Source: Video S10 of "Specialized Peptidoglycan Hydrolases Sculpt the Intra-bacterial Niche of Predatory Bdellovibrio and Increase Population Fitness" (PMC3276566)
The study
Bdellovibrio bacteriovorus is a small predatory bacterium that attaches to other Gram-negative bacteria, enters their periplasm and replicates there. The authors delete two genes, bd0816 and bd3459, which resemble dacB genes for PBP4-type peptidoglycan-cutting enzymes, and test what the loss does to predation.

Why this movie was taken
It belongs to a set comparing wild type and mutants when two Bdellovibrio cells are attached to a single prey cell. Here the predators are the double deletion mutant (Δbd0816 Δbd3459) of strain HD100 and the prey is E. coli K-12 MG1655. Predators and prey were mixed, incubated about 10 min at room temperature, then placed on a 1% agarose-Ca/HEPES pad. Single-panel greyscale time-lapse phase contrast, 100x objective, no fluorescent marker; images were sharpened and smoothed. One frame per minute (29 frames, about 28 min), played at 7 frames per second; no clock is printed. Scale bar 2 µm.

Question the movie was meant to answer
What does each of the two predators do over time, and does the prey cell's outline change?

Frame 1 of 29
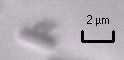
Two Bdellovibrio cells have one E. coli between them and the food inside it, and at this point both appear to be still outside. The prey is the dense rod, roughly 2.5 µm long and not rounded, so its peptidoglycan still holds its shape. Along one flank sit smaller, paler bodies that join it and arch away, most likely the two predators attached close together. Their outlines merge at this resolution, so I can't assign each one's contact point with confidence.

In wild-type predation, Bdellovibrio attaches by one pole, opens a small hole through the outer membrane and wall, squeezes into the periplasm and reseals the entry site. The prey usually rounds into a bdelloplast during this process, and the predator then digests the cytoplasm and grows as a filament.

PBP4-type enzymes cut the peptide cross-links between glycan strands, so Bd0816 and Bd3459 are good candidates for loosening the prey wall enough to let it round. These predators lack both. If the enzymes drive rounding, the rod should persist during invasion; a stiffer wall might also slow entry. Rounding may normally help shut out a second predator, so whether one or both of these cells enter is the telling outcome.

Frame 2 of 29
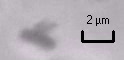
Both predators are still attached outside the prey, and neither shows clear entry over this minute. The paler bodies still project from the same flank of the E. coli, which fits a firm hold: a Bdellovibrio only probing a cell can let go and swim off within minutes. If these two are committed, each is probably working on the envelope at its attached pole, opening a pore too small to resolve here.

The prey remains a straight rod of about the same length, so its peptidoglycan is still bearing load. It looks a little broader, but its bright halo faded at the same time, so a focus shift explains this better than swelling or early rounding. The same shift probably blurs the pale gap beneath the arch, and I would not read that as a predator moving inward. An unrounded rod this early doesn't yet test the role of the missing enzymes.

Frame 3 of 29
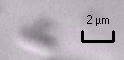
The two predators remain attached outside the E. coli, and neither has clearly begun to enter. Their merged bodies still project from the same flank of the prey. The outermost tip looks fainter and blunter than a minute ago, but the whole group is now out of focus, so I would not count that as a predator shortening its exposed part by pushing in.

The prey is still a straight rod of about the same length. Its dark core looks thinner beside the returned bright edge, but its blurred outline is no narrower than a minute ago, so this frame cannot yet tell whether the earlier broadening was focus or swelling. A wall being loosened over the whole cell should also shorten the rod, and that has not happened, so its peptidoglycan still holds the shape.

In wild-type predation, attachment commonly lasts several minutes before entry, so a pause here need not reflect the missing enzymes. The predators are probably still securing their hold or opening the envelope, neither of which can be resolved at these contacts.

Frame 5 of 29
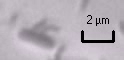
Both predators are still outside the E. coli, and they can now be told apart: two slim bodies spread like a V from neighbouring sites on the same flank of the prey, their far ends free. The arch in the earlier notes was these two cells blurred together, and the gap beneath it is simply space between the outer predator and the prey. The separation came with sharper focus, so it need not mean that either cell moved.

Each predator seems to hold on by one end, as expected for polar attachment, and most of its length remains exposed. Any pore is probably still being made. With entry sites so close, both cells would be working on nearly the same patch of wall.

The prey is still a straight rod of similar length, with no rounding. Other small cells are now visible nearby, one close to a prey pole; they may be free predators, but I see no attachment.

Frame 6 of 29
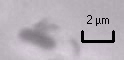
The two predators stay fixed to the E. coli while the unattached cells around them shift, which strengthens the case that the pair is firmly held. The small cell that lay near one prey pole is gone from there, and a slim, curved cell now lies more than a micrometre from that pole at a different angle. This may be the same cell or a new arrival, since a minute is ample time for a flagellated Bdellovibrio to swim in or out. Either way, the nearby cell was not a third attached predator. Other small cells have also left view, though softer focus may hide some.

Both attached bodies still project from the same flank with their free ends spread, so neither has clearly begun to enter. Their blurrier outlines fit the focus change better than shortening. The prey remains a straight rod of unchanged length, with no sign that its wall has been loosened overall; any local cutting at the contacts would be too small to see.

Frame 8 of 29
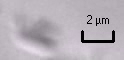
Both predators kept their hold on the same flank of the E. coli, and neither can be shown to have begun entry. A minute ago their free ends were still spread in a V with most of each body exposed. They have since blurred into one broad, pale shade over the same contact region, and the whole prey lost focus with them, so this is not evidence of pushing in.

The prey remains an elongated rod. Its narrower dark core and stronger bright edge come with the defocus, so I read no real thinning or wall change.

Unattached cells keep passing. A slim cell came up to the prey's far pole, or close to it, and was gone a minute later, perhaps the curved cell seen earlier. A faint smudge now lies by the opposite pole, possibly another visitor, but it is too blurred to call attached. Such brief visits contrast with the pair's persistent hold, which is probably now irreversible attachment.

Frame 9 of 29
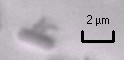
Both predators are still outside the E. coli about eight minutes into the recording. With focus restored, their two slim bodies again spread as a V from the same part of the prey's flank, free ends exposed, so last minute's broad shade was blur and not the start of entry. Their bases converge so closely that I can't tell whether each has its own contact with the prey wall or one partly overlies the other.

The smudge by the prey's pole has gone, so it was probably another passing cell and not a third attachment. The pair's hold has now outlasted several such visits.

The prey is still a straight rod of about 2.5 µm, with its width back too. Any cutting of its peptidoglycan must be local, or not yet enough to change its shape. Since neither predator has visibly entered, the intact rod still can't be credited to the missing enzymes.

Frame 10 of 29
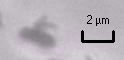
Both predators remain attached outside the E. coli, and there is no clear step toward entry this minute. Their free ends still spread as a V and reach about as far from the prey's flank as before, so neither has measurably shortened by pushing its body in. Their bases now blend into the prey, but a predator sliding inward should also draw its free end closer, and that has not happened.

The prey keeps its rod shape and length. It looks broader and more evenly grey, but its bright edge faded at the same time, as in the second frame, where the extra width proved temporary. Focus is therefore the likelier cause. Early wall loosening under the two contacts is possible, but would need the width to persist once the edge sharpens.

Any work on the envelope is probably still confined to the contact sites, too small to see here.

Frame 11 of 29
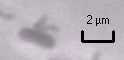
Both predators are still attached outside the E. coli, and neither has visibly pushed in. The one that stands off the flank at a steep angle keeps that angle and its reach of about 1 µm. The free end of the other now lies perhaps 0.1-0.2 µm closer to the prey's flank, with its outer part looking like a separate blob. Because its partner did not shift with it, this may be a small pivot about the attached pole, though a move this slight could still be blur. Swinging sideways would not shorten the exposed body as entry does, and its tip reaches about as far along the prey as before.

The prey is still a straight rod of the same length. It remains about as broad as a minute ago and its bright edge is still weak, so the width still fits focus, and wall loosening stays an open but less likely reading.

A slim cell has come into view well off one prey pole without touching it, probably another unattached predator. The pair's hold continues while others come and go.

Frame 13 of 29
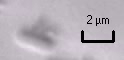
Both predators are still attached outside the E. coli about twelve minutes in, with no visible entry. A minute ago, in sharper focus, one showed as a slim, straight body reaching about 1 µm off the flank, while its partner was a continuous comma-shaped cell arching over the prey with its free end bent back toward it. So the separate blob I described in the last note was the outer part of this curved body, and its apparent pivot may have been no more than curvature coming into focus. Their bases lay roughly 0.4-0.5 µm apart, one on either side of the prey's midpoint, which favours each cell having its own contact with the prey wall.

Neither exposed body had shortened in that view. The present smearing comes with defocus, and the gap beneath the curved cell persists.

In the sharp view the prey was a straight, unrounded rod that had lost the extra width of the preceding minutes, so that width was focus and not wall loosening; its thin dark core now is likewise not wall change. The slim cell off its pole has left, while the pair holds on. Contact without visible entry has lasted throughout, but slow entry cannot yet be blamed on the missing enzymes.

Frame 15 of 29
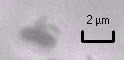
Both predators are still outside the E. coli about fourteen minutes in, and neither has clearly pushed in. The straight one again shows a distinct free end, reaching within about 0.1 µm of its distance from the flank before the blur. Less of its body seems exposed, but mainly because the prey's outline now spreads toward it. The curved predator's outer half again lies along the flank across a clear gap. The link to its base is faint, as in an earlier view that later resolved into one continuous cell, so I would not call it detached.

The prey looks markedly broader, about 1 µm across at its outer edge, but this arose within a minute as its bright edge vanished, so focus remains the likelier cause. Early wall loosening is possible only if the width lasts. It is still clearly a rod of about 2.4 µm, with none of the shortening expected as a cell rounds up. Its peptidoglycan therefore still sets its shape, while any pore-making probably stays local to the contacts.

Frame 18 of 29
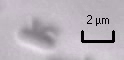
The straight predator has probably begun to push into the E. coli while turning on its contact, about sixteen to seventeen minutes in. Over three minutes its free end swung 0.4-0.5 µm along the flank, away from its partner and toward the pole nearer its own base, while that base moved only 0.1-0.2 µm. Straightening up should have lifted its free end farther off the flank. Instead its reach fell from about 1 µm to 0.8 µm, so part of the body has probably gone in. Focus changed too and this is only a fifth of its length, so I call it an early sign. The contact may act as a flexible hinge; the frames can't say what drove the swing.

The curved predator again shows as one continuous arch joined to the flank, which confirms that the faint link seen earlier was not detachment. It neither swung with its partner nor lost height, so a turn of the whole group or a blur common to both is unlikely.

The prey stayed broad for several minutes, then narrowed as its bright edge returned, favouring focus over wall loosening. Its unchanged rod length shows no rounding as this possible entry starts.

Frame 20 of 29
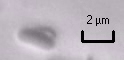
The straight predator has probably pushed into the E. coli, the first convincing entry here. Its outside body had already begun to shorten; about 0.8 µm stood off the flank two minutes ago, roughly half a micrometre a minute later, and now none projects. It shortened toward a base that barely moved, as expected of a cell squeezing through a pore into the periplasm. The graded loss, over about four minutes in all, makes sudden detachment less likely, though the cell had been tilting, so folding flat against the prey or under its partner's base can't be excluded. I can't resolve its body inside.

The curved predator is still outside. Its free end has sunk about 0.2-0.3 µm toward the prey's flank near the pole, narrowing the gap; this may be bending or the start of its own entry.

The prey remains a rod of similar length. If entry is real, Bd0816 and Bd3459 aren't essential for it, so other enzymes probably open the pore, and rounding need not come first. The unrounded shape fits the role reported for this pair in rounding prey (PMC4686830); a wild-type entry is needed for comparison.

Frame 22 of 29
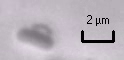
The first predator has still not reappeared as a separate body two minutes after it vanished, which modestly supports entry. One doubt remains: the curved predator's arch now comes down about where the first one had stood, so a remnant folded into that limb can't be excluded.

The curved predator remains outside and has shifted bodily along the prey. Over the first minute its arch bowed farther from the flank, its free end drew back roughly 0.2 µm from the prey's pole, and its inner limb came to rest about 0.4 µm farther along the flank, on its partner's side of the midpoint. It has held that shape since, apart from some blur. The narrowing I noted earlier was therefore not a start of entry. A shift of both limbs is more than a swing about the old contact: either the cell's hold has slipped or moved, or part of its body that was hidden beside its neighbour is now exposed. At least as much of it shows as before, so none has visibly gone in.

The prey is still a straight rod of about 2.4 µm. If one predator is inside, its peptidoglycan has kept the rod shape through that invasion, consistent with too little cross-link cutting to allow rounding. Whether this leaves the wall open to the second predator remains unanswered.

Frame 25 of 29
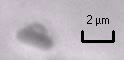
The curved predator is still outside the E. coli, and in the last minute its whole arch has moved again in the same direction as before. It held its shape for two minutes; then its outer limb and the gap beneath it moved about 0.2-0.4 µm toward the pole opposite the one its free end used to overhang. The crown shifted too and still stands about as far off the flank, so the cell is being displaced along the prey and not drawn in, although some shortening into a limb can't be excluded. Because both limbs have moved, I can't say which end holds the prey; the outer limb, formerly the free end, now seems to reach the flank. A cell settled on one fixed pore should not travel like this, so its hold may be loose.

The first predator has not reappeared, which still favours entry, though I can't resolve it inside.

The prey keeps its rod length. The broader shoulder beside the arch appeared with the shift and blur, and is probably predator lying against the prey, so I would not call it wall loosening. Any first invasion has therefore still not been followed by rounding.

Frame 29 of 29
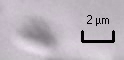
The curved predator is still outside the E. coli in the last clear view, about 27 minutes in, and its two ends have exchanged roles. Early in the interval the limb that had seemed to be its attached base lifted off the prey, exposing a free end with open space beneath it. The cell now meets the flank by its other limb, the end that had been free for most of the recording, and points toward the opposite pole. Its polar contact was therefore either remade, hidden all along, or carried round as the cell turned over. Bdellovibrio normally fixes itself irreversibly by one pole before entering (PMC10225642), so this cell may never have committed. About 1.6 µm of it is exposed, more than before, so it has not been pushing in.

The prey's broader shoulder became a separate limb as that end lifted, so it was predator lying against the prey, not a change in the wall.

The first predator never reappears, so its entry remains probable, though unresolved inside. The prey was still a straight rod of about 2.4 µm before final defocus, which hides both cells. The prey's wall therefore kept its shape for eight minutes after that probable entry, consistent with loss of Bd0816 and Bd3459 impairing rounding. Double invasion is not shown here.

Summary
Bdellovibrio feeds by gripping a Gram-negative cell with one pole, opening a small pore in its envelope and moving into the periplasm. In wild-type predation the prey usually rounds as its wall is loosened. Here two predators lacking both PBP4-type enzymes hold neighbouring sites on one flank of an E. coli rod from the start. For about 14 minutes neither visibly enters, while unattached cells come and go. From about 15 minutes the straight predator turns on its contact and its exposed body starts to shorten, from about 1 µm to 0.8 µm at 17 minutes, half a micrometre at 18 and nothing visible at 19, so it has probably entered, though it is never resolved inside. The curved predator never visibly enters. From 20 minutes its arch shifts along the prey, and by 25 minutes its former base is free while its former free end meets the flank. The prey stays a rod about 2.4 µm long for at least eight minutes after the probable entry. Final defocus hides both cells' status.

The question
The movie answers most of it. The prey's outline is the firmer result: its length stays within about 5% in clear frames up to frame 28, and its changes in width follow focus. In the study's wild-type recording of a single invader (Video S1), the prey went from about 2.2 by 0.85 µm to 1.6 by 1.15 µm around entry; nothing like that happens here. One predator probably enters, its body shortening over frames 16 to 20, but folding against the prey or under its partner remains possible. The other is still outside at about 27 minutes; frame 29 is too blurred to judge. So double invasion is not shown. Nor can this cell's failure be put down to the first entry or the missing enzymes: in a wild-type recording (Video S7) one of two attached predators also stays out, for nearly 20 minutes after its partner enters. An unrounded prey fits the reported role of Bd0816 and Bd3459 in rounding prey (PMC4686830), but one cell cannot prove it.

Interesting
1. The first predator's free end swung 0.4–0.5 µm as its body began to shorten, its base moving much less. The contact may be flexible, perhaps because pili or adhesins at the pore let the cell pivot as it enters, as suggested for Bd0875 (PMC11003981). Low to moderate confidence, since focus also changed. Faster imaging of predators and prey membrane carrying different fluorescent labels would test it.

2. The second predator travelled along the prey and exchanged its joined and free ends, between about 20 and 25 minutes. The exchange is moderately sure; its cause is not. It may have lost or never fixed its polar grip, turned over about a hidden contact, or been disturbed by its neighbour's entry. Labelling one predator pole would separate these.

3. Both predators attached close together, while passing cells did not stay. That patch of envelope may favour attachment, or one predator may make it easier for another. Very low confidence from one prey. Mapping attachment sites on many prey against random placement would test it.

